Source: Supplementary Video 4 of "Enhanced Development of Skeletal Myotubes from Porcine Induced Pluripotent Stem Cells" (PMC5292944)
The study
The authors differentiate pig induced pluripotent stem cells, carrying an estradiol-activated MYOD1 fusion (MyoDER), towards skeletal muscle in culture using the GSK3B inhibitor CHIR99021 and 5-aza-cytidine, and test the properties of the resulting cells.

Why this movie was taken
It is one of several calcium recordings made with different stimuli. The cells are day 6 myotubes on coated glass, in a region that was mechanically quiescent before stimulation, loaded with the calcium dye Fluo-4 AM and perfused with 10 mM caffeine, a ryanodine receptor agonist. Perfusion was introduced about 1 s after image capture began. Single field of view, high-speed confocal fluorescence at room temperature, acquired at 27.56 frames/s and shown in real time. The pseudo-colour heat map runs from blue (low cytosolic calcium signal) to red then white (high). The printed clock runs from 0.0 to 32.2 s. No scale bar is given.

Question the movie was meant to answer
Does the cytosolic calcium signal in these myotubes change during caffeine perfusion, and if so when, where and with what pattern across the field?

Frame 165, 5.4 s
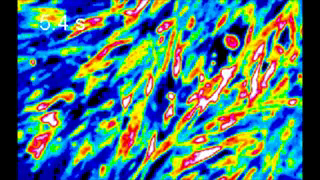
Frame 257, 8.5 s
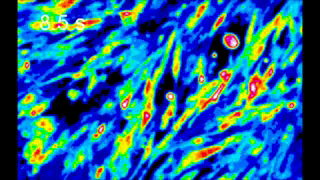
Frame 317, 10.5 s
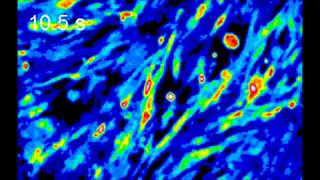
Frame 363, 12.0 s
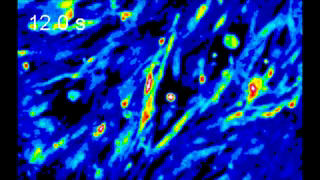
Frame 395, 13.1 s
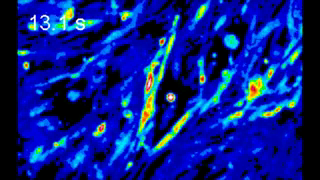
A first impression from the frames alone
The end that pulls off a contracting myotube becomes the fastest oscillator in the far-side group. Seen: the bulb is continuous with an elongated partner at 4.3 to 5.4 s, separated by 6.4 s, and can be followed in place as the small round cell to the end. The notes time its later cycle at about 0.4 s, while its former partner, the spindle, goes nearly silent and then fires at roughly 1.3 to 1.7 s intervals. Two parts that were joined or touching therefore have very different rhythms after separating. Inference: rounding or detachment may have raised calcium entry (stretch-activated or store-operated channels, or membrane leak), or removed an electrical load that slowed it. They may also always have been two cells with different clocks.

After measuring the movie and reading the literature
A cell parts from its neighbour, then pulses fast
After caffeine, one small bulb-shaped cell parts from a shortening muscle cell and about six seconds later starts calcium pulses at 2.7 per second, four to five times faster than its former neighbour, but this happened once and the movie cannot show that the parting caused it.

The test that would settle the cause cannot be run. Before caffeine both parts are silent, during the release surge both are smooth, and no membrane marker exists. What follows is one event in one movie.

What is seen is clear. At 4-6 s a dumbbell lights up on the left. Its bright neck is continuous to about 5.8 s, thins at 6.0-6.3 s and is dark by 7.3 s, as the spindle shortens leftward and the bulb rounds up. The bulb can be followed without a break. It decays, lies flat from 9.7 s, and begins pulsing at 12 s, first at 2.25 Hz, then 2.7 Hz. The spindle stays silent until 19 s, then fires nine times at 1.1-2.1 s intervals. No fast rhythm precedes parting, although the test would have found one a quarter of the later size.

The bulb has the highest dominant frequency of 87 oscillating regions, but four others also lie at 2.3-2.6 Hz. These looked elongated and attached in the frames viewed, though attachment was not tracked, and those traced speed up over the same period. Parting is therefore probably not required for a fast rhythm. The delay of about 5.5 s points the same way.

Whether bulb and spindle were ever one cell is open. The spindle's process runs 5-8 pixels beside the bulb towards a distal part. I first read these as one long cell, but only 6 of 9 spindle events match: 6 of 6 up to 27.5 s, then 0 of 3. They may be two coupled cells. A spot 31 pixels from the bulb follows 25 of its 37 upstrokes (p 0.02) and correlates at 0.69, suggesting that the bulb keeps another contact; yet that spot also follows 11 of 11 events of a different cell, and rose late in the first response. The smooth neck still favours shared cytoplasm.

The best explanation, at about 0.6, is two touching cells with different rhythms separated as the larger shortened. A torn lobe freed of electrical load is next (0.2); a smooth-muscle model makes it plausible in principle (PMC8517141). Rounding or leak is less likely (0.12): sampled round cells here and in the acetylcholine movie were not clearly fast, but may not be healthy. Artefact is unlikely. No other movie showed a parting, but these were not searched thoroughly.

The source paper reports asynchronous oscillations after caffeine, plots only the whole field for caffeine, and shows neighbouring cells with different spontaneous rates (supplements). New here are only the parting and the rate of one bulb; the biology is of a known kind.

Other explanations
1. True lobe torn off and sped up by loss of electrical load: 0.2. For: continuous neck (one event); no phase relation to the spindle afterwards (R 0.31, p 0.25, 8 events); a smooth-muscle model has weaker coupling giving faster firing (PMC8517141); fastest of 87 regions. Against: 4 other fast regions show no parting in the frames viewed; 5.5 s delay; possible link to (99,77).
2. Rounding, stretch or leak raised calcium entry: 0.12. For: settled level 1.6-1.8 and rounded shape, though thickness alone could raise the level. Against: the upper-right round object here shows no rhythm, nor did the round objects sampled in S5 show clear fast rhythm; these may be dead or saturated, so this evidence is weak. No external-calcium or blocker test exists.
3. Display, pump vibration or duplicate frames: 0.03. Against: fast power is local, flat before 12 s, outline steady; duplicates recur at about 1.2 Hz.
4. Another cell moved in: under 0.03; excluded by continuous tracking.
5. Aliasing of a rhythm above 7.5 Hz: under 0.02; smooth speeding-up with fast rise and slow fall.

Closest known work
PMC5292944 (source; opened): nearest. Same movie; reports asynchronous caffeine oscillations and differing single-cell spontaneous rates. Left as new: one parting event and the 2.7 Hz rate of one bulb. PMC8517141 (opened, passages): simulated smooth muscle, stronger gap-junction coupling lowers frequency; same idea as rival 1, but a model, another tissue, no physical parting. PMC5593883 (opened, passages): C2C12 myotubes, light-evoked transients spread through a cell in under 25 ms; relevant to fast spread, no detachment. PMC4203723 (abstract opening only): sustained stretch starts calcium oscillations in mesenchymal stem cells; different cell and stimulus. PMC2902508 (abstract opening only): caffeine-evoked calcium signals in myotubes carrying frog receptors. Eight searches found no report of a severed or rounded myotube changing rhythm; this is limited to open titles and abstracts.

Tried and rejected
Spindle and distal part as one long cell: my own earlier reading, not supported by 6 of 9 matched events, with the last 3 unmatched. Bulb-spot link as proof of a process: narrowed, since the spot also follows 11 of 11 events of another cell. Phase locking of bulb to spindle: first hint from peaks not supported with upstrokes and a shift null (R 0.31, p 0.25; five other cells p 0.07-0.94). Rotating wave inside the bulb: central lags within about +/-0.03 s. Pump vibration or global flicker: fast power not shared. Round shape as sufficient: sampled round cells not clearly fast. Clock digits also give 3 Hz and were excluded.

